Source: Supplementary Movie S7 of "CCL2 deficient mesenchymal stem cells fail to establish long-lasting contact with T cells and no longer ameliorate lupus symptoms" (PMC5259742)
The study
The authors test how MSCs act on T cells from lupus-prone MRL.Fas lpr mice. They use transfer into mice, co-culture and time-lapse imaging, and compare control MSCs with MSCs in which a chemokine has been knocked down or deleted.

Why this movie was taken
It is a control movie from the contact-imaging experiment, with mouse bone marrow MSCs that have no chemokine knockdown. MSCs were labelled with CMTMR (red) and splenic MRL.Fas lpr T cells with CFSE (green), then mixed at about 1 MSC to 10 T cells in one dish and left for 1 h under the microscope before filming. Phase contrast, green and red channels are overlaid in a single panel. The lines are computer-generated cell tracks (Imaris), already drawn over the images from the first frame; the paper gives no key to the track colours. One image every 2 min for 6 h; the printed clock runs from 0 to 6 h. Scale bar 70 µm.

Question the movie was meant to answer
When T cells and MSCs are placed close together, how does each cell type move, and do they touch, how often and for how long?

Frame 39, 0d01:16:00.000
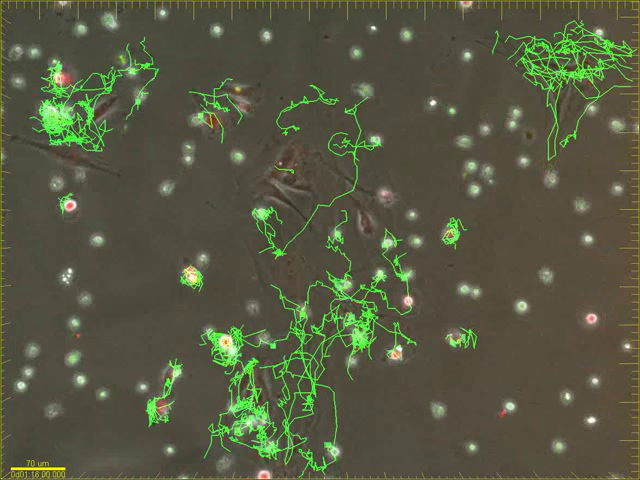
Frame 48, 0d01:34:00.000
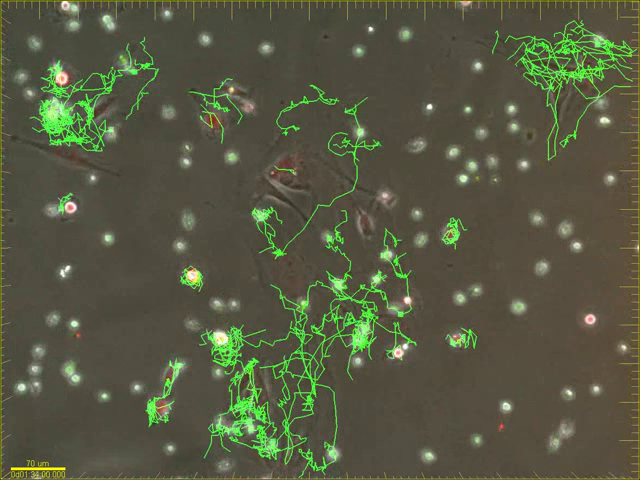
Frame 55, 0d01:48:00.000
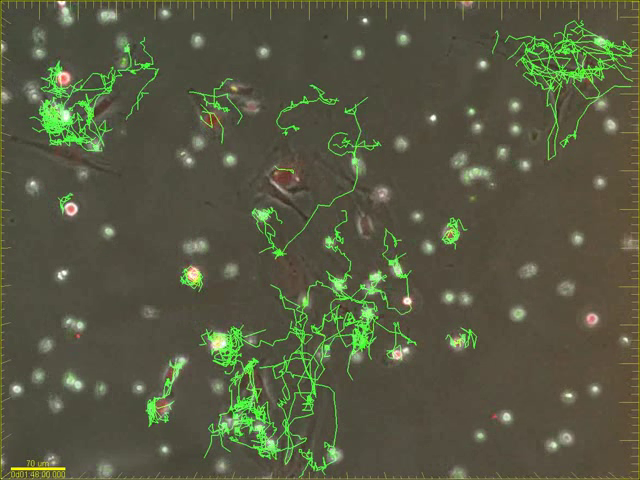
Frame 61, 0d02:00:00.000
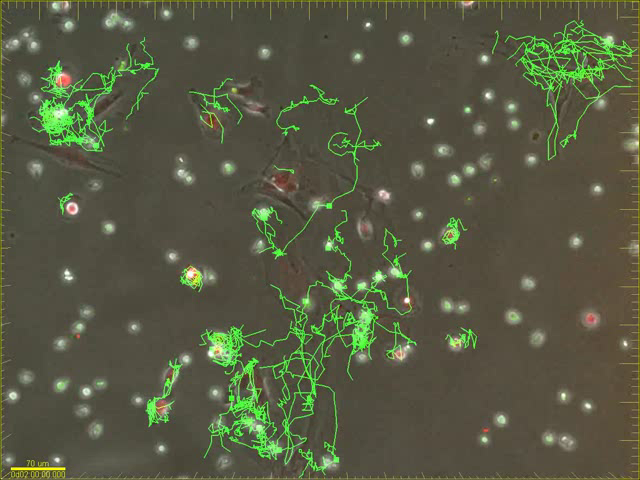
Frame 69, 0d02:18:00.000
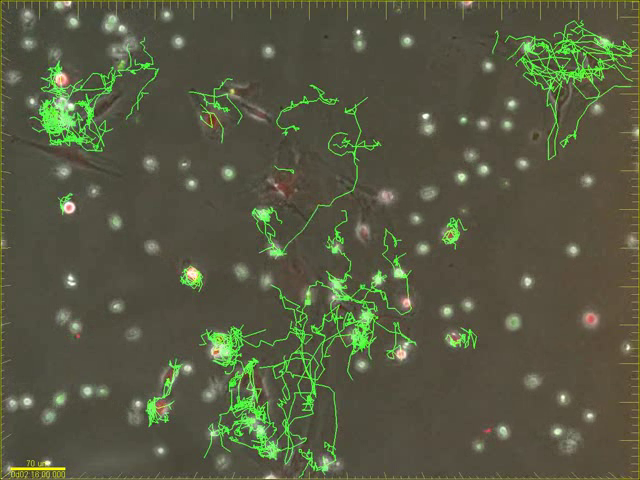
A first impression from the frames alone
A tracked T cell over a spread MSC seems to shrink into a small, intense, two-label body that stays put for well over an hour. Seen: the tracked T cell is a pale, ordinary cell over or beside the spread MSC early on. It looks smaller and brighter by about frames 48-61. From about frame 67 it is a compact spot in which CFSE and warmer CMTMR-like signal overlap. It then creeps only about a cell diameter or two until about frame 119. The notes report CFSE-rich bodies on the upper-left MSCs; here the change from intact T cell to compact body can apparently be followed. Inference: T cell death followed by binding or engulfment by the MSC, or dye exchange at a stable contact. Established: stromal cells can clear apoptotic cells, and apoptotic-cell uptake can change MSC immunoregulation; lpr T cells lack functional Fas, so any death would need another route. The drawn track and the flat overlay limit confidence.

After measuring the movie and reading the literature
Bright T cell rides a stem cell's edge
One strongly labelled T cell stays at a stem cell's edge for hours and looks small and yellow there, but no clear step of shrinking or dye gain could be shown, and it later shifts quickly, so the movie does not show it dying, being eaten or taking up the stem cell's dye.

What could not be tested comes first: raw channels, depth and viability are unavailable, so death, engulfment and dye exchange in this one cell can be neither proved nor fully excluded. The evidence is 1 cell in 1 recording.

The object is real. A pale T cell begins near the lower left of a red spread mesenchymal stem cell (MSC), moves slowly up to its margin, and from about frame 70 looks like a compact yellow spot. Movie S8 is the same recording zoomed in: a clearer view, not a repeat.

In the zoom the cell is rounded and strongly CFSE-positive from the first frames. Its phase-bright core is 102 px at frames 25-32 and 102-151 px afterwards, without a step at frame 67, while brightness rises gradually. The coarser S7 measure does fall, from 58 to 29 px around frames 31-54, but tracks overlie the cell there. Red in the adjacent MSC rises from about 17-22 to 31-35 counts as they meet, and the cell's excess over it has no trend. Measured against the opposite side, the excess rises after frame 80, so the answer depends on the background chosen. The excess is above that of 14 bright off-MSC detections, so faint dual colour may be real. Coarse colour blocks and track lines forbid more.

The cell does not come to rest at frame 67: it is slow throughout and moves 24 µm net over frames 67-119. Between frames 121 and 122 it shifts about 16 µm, and later its green tail changes sides. This suggests, without proving, a living polarised cell; MSC edge recoil is an alternative. Compact bright cells become commoner across the field (8% to 31%), so compactness alone is not specific; it could also mean more cells are dying. A neighbour was compact and still at frames 106-138 and later moved, but its reversal rests on one enlarged sample.

Best explanation, about 65%: a CFSE-bright T cell in long contact with an MSC, coloured yellow mainly by superposition. Its low speed, below the paper's 2-3 µm/min for contacting cells, counts against. The paper already reports such contacts, about 80 min on average and up to 6 h, and Figure 6a shows this field. It states no MSC-induced apoptosis under 12 h imaging but leaves apoptosis-driven detachment open. MSC engulfment of apoptotic thymocytes is known, with z-stacks and voids as proof for neutrophil targets. Nothing new is demonstrated. S9 and S10 were only glanced at and do not test repetition.

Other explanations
1. T cell already dying or dead before filming, bound to the MSC: 15%. For: slow, compact, bright, present to frame 181. Against: shift and tail reversal, no fragmentation seen. No viability test possible.
2. Death during the movie, with or without engulfment: 6%. For: S7 area fall and steady brightening. Against: no step at frame 67 in the sharper S8, no void seen, the cell leaves its position. No z-stack.
3. Dye or membrane exchange with the MSC: 7%. For: red excess about 20 over the MSC, above reference detections, and rising against the lower-right background. Against: present from the start and no trend against the MSC side; block chroma and tracks make small red differences unreliable.
4. Cell carrying red from labelling carry-over or fragments: 7%. For: apparent dual colour from the start. Against: nothing specific; needs raw channels.

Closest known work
Nearest opened: PMC5259742 (source): same movie; reports hour-long T cell-MSC contacts; no death or uptake.
PMC10349065 (opened, passages): bone-marrow MSCs engulf end-stage neutrophils and apoptotic thymocytes, shown by flow cytometry, z-stacks and cytoplasmic voids. Same idea as the proposed engulfment; there the targets were dead or end-stage beforehand, and here neither void nor z-stack exists.
PMC7956485 (not opened): trogocytosis review. PMC3958307 (not opened): FasL-dependent MSC immune regulation; that route should not apply to Fas-deficient T cells.
Left as new: nothing demonstrated; only an untested, faint dual colour in one cell.

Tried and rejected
Shrinkage at frames 39-67: not a step in S8, though S7 falls then. Red gain at frame 67: no trend over the adjacent MSC, but a rise over the lower-right background. Track marker as sole cause of yellow: rejected, since yellow lies away from the square marker in S8. Repeated frames: none. Green intensity change: unusable, green near 250 and tracks overlap. S8 green area rise (143 to about 390 px): not used, track masking changes. First tracking script gave no output, rerun in a check. The trackers used hand-placed seeds. Last search returned nothing because the call budget was spent.

